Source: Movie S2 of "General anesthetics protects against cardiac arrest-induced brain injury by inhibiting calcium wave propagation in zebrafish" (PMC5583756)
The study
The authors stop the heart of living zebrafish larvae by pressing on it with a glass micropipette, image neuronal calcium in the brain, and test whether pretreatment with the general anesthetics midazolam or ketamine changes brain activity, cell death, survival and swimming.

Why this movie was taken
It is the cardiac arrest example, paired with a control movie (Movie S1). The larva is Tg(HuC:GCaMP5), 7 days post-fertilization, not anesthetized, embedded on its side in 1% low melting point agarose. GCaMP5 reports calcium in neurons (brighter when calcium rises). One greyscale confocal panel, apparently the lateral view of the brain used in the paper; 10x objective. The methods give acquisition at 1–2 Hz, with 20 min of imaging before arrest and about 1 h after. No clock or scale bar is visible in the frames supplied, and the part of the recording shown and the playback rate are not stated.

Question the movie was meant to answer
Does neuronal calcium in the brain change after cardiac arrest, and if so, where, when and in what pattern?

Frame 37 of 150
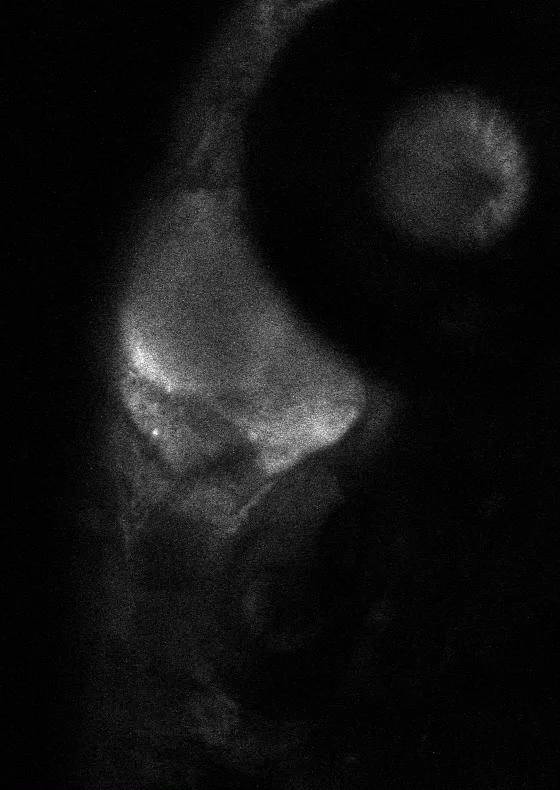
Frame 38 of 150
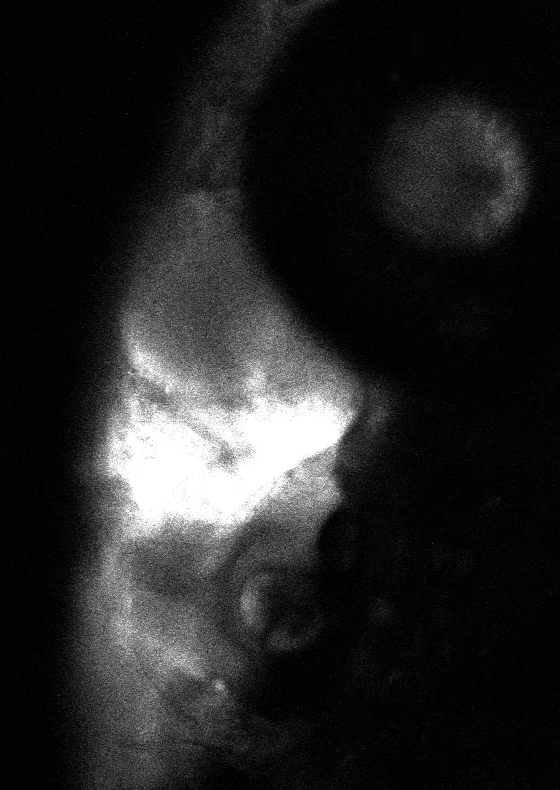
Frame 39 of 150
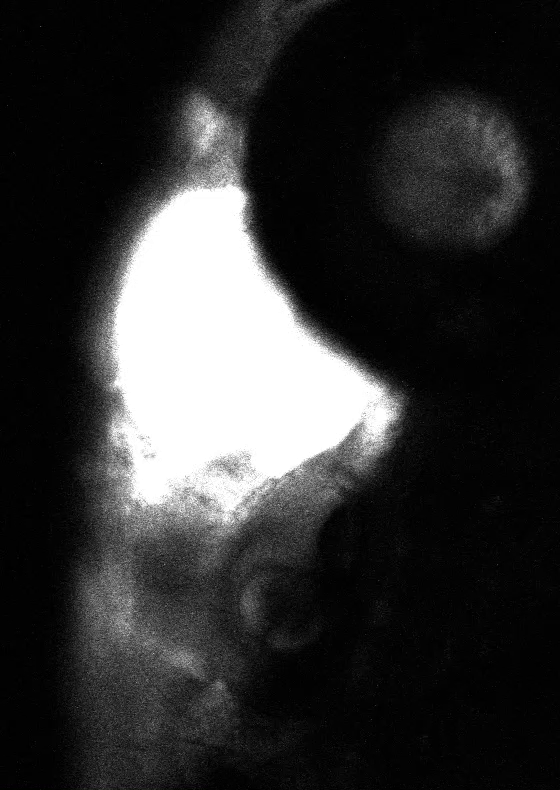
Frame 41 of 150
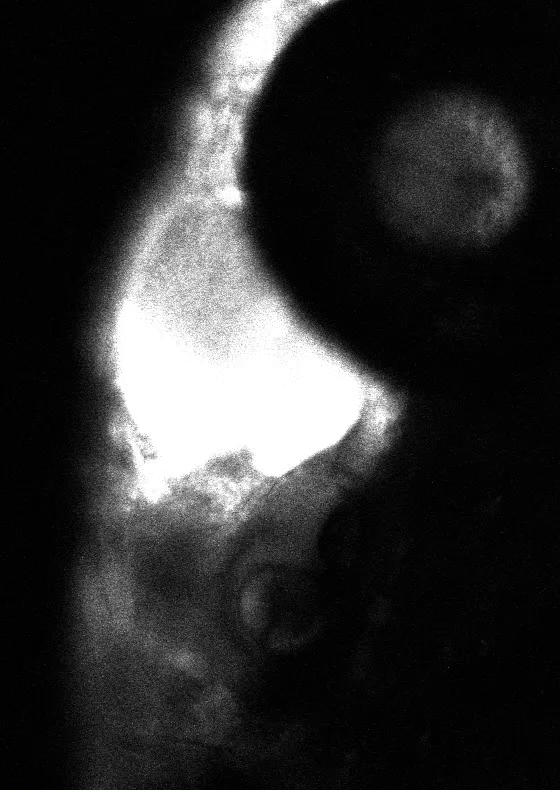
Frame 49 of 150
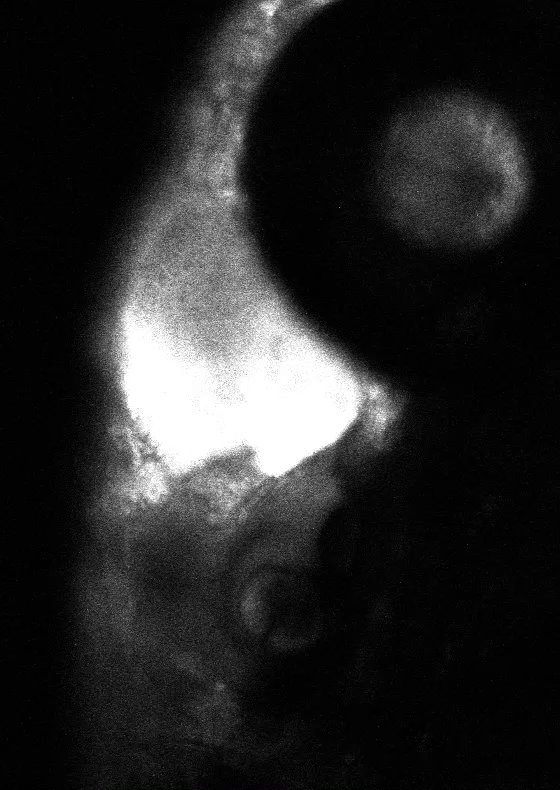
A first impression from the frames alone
The surge seems to have two parts: a short rise almost everywhere, and a long plateau in a middle zone only. Frames: almost all visible brain neurons brighten within frames 38-41. The caudal hindbrain is falling by 39 and the rostral tectum by 41. The caudal tectum, the hindbrain just behind it and the ventral lobe stay saturated past 49 and are still high at 150. Recruitment order does not predict recovery: the earliest (caudal hindbrain) and latest (forebrain) regions both recover fast. Before the surge the lobe interior and the tectum interior are about equally dim, so expression level alone does not easily explain why the lobe holds and the rostral tectum falls. Inference: a fast network discharge or depolarizing front may cross the whole brain, while a separate local failure (stuck depolarization, calcium-store release or weak pumping) follows only in the middle zone. Saturation hides peak size, and acid quenching could mimic the fall.

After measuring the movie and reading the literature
Dying fish brain: calcium flash, then uneven plateau
In one larval zebrafish whose heart was stopped, nerve-cell calcium flared across the visible brain within about 36 seconds and then fell only part-way, by different amounts in different regions, with a second rise minutes later in the lower midbrain.

Two limits come first. Much of the supposed plateau zone is clipped, so its decay cannot be measured, and there is one arrested fish. My own stricter test also went against a claim I had been ready to make, a slow second front.

What is seen is a fast calcium wave. At about 12 s per frame (Fig. 2b against), it is in hindbrain and cord at frame 38, tectum at 39 and the front of the forebrain at 41. Unclipped peaks are about 7-8 times baseline. Early decay differs between unclipped regions, with fitted times of 1.8-8.3 frames.

The reader's second part, a plateau in a middle zone only, holds in part. Fifteen of 16 measured boxes end at 1.35 times baseline or more, so the 'recovered' caudal hindbrain, rostral tectum and forebrain in fact stay near twice baseline. The caudal tectal band looks saturated because it began bright; it ends at only 1.35x. But the ventral tectum ends at 4.2x and the rostral tectum at 1.9x from similar starting brightness, so expression does not explain the whole difference. The end levels are graded, not two classes.

The traces also contain something the reader missed. The ventral tectum falls to 3.4x by frame 49 and rises to 4.6x by frame 67. In 6 of 8 neighbouring boxes the rise is 21-53 times noise; the control shows nothing of that size. At first it seemed to travel. With the decay fitted explicitly, a model with no travel matched the 26 boxes to 1.20 times noise, against 1.04 with lag. Travel is thus not established, and light from the saturated lobe beside it remains a serious rival.

The paper reports the wave order and overload. Fig. 1d and 1f plot a peak with a raised tail, and one fish (CA6, possibly this one) shows a dip and hump; none of this is discussed. Figs. 3 and 4 do not resolve regions. Nearest outside work is immature rat cortex, where neurons repolarize briefly before terminal depolarization; regional differences in anoxic depolarization are also known.

I conclude: a known kind of event, an anoxic-type wave with incomplete, region-dependent recovery, in a new setting, plus a confined second rise that needs unsaturated imaging. Mechanism (pumps, stores, glutamate, depolarization) is untested. Lower gain, optical sectioning and voltage or potassium recording in the ventral tectum would decide it.

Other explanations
Rivals are not exclusive.
1. Clipping and expression make the plateau: true for the caudal tectal band and dorsal hindbrain (1.35x, 1.9x at end); unlikely (about 10%) for all of it, given unclipped ventral tectum 4.2x versus rostral tectum 1.9x at similar base.
2. One wave and a continuous range of clearance rates, no second process (about 25%). For: graded end levels. Against: non-monotonic ventral and mid tectum traces.
3. Light scattered or out of focus from the saturated lobe makes the second rise (about 30%, raised after). For: the rise is next to the lobe, shrinks with distance, has nearly one common shape, and the lobe's own course is hidden. Against: the rise reaches about 1.4 baselines in tissue that itself had fallen, and a small lag term still improves the fit (1.20 to 1.04).
4. Swelling or focus shift (about 15%). For: drift up to about 5 px. Against: drift-corrected interior boxes agree; frames 49-79 show no matching displacement. Focus was not measured.
5. Acid quenching or GCaMP saturation shapes the fall (about 20% as contributor). Untestable; quenching alone would not give a second rise.

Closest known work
PMC5583756 (source, opened): same wave, overload and peak-plus-tail traces. Left over: the map of end levels corrected for brightness and the ventral tectal second rise.
PMC10034194 (opened by passages; nearest outside paper): immature rat cortex slices show anoxic depolarization, transient repolarization, then terminal depolarization. Same order of first event, partial recovery, later second event; differs in measuring voltage, in slices, with delays up to tens of minutes. Left as new: an in vivo fish calcium example confined to one region.
PMC3819273 (opened by passages): thalamus and hypothalamus differ in anoxic depolarization and recovery across a boundary. Same idea of regional recovery; differs because recovery there followed return of oxygen/glucose, and hypothalamus was resilient, opposite to here if the ventral lobe is hypothalamus (my inference).
PMC4011844 (opened by passages): brainstem repolarizes, forebrain does not. Fits the caudal hindbrain's fast fall but not the forebrain's.
PMC13461163 (opened by passages; no two-phase result found): calcium overload during spreading depolarization in mouse stroke.
PMC7643106, PMC9259542, PMC8884062: abstracts only.
Zebrafish searches gave only the source paper for such a wave; open-access titles and abstracts only.

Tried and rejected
Rejected: caudal tectal band as a plateau (clipping). Rejected: return to baseline in caudal hindbrain and forebrain. Rejected: one decay time in unclipped boxes. Withdrawn: a slow front at 0.6-1 um/s. Simple half-times gave trends on 3 of 5 lines and none on 2, with bootstrap half-times 56.2 to 60.4, but half-times are biased by the underlying decay; the explicit decay-plus-rise fit gave positive slopes on 4 of 6 lines (0.09-0.18 frames/px, n 4-6), r 0.38 on a fifth, and no result on the sixth, with several poorly determined fits, while the no-travel model fits nearly to noise. Not possible: lobe decay (clipped), focus shift, voltage, pH, raw 12-bit data, a second arrest movie. Control boxes are not anatomically matched; whole-brain mean 0.98-1.08 was also used. Positive control: the eye step at frame 80 (121 to 218) is recovered.

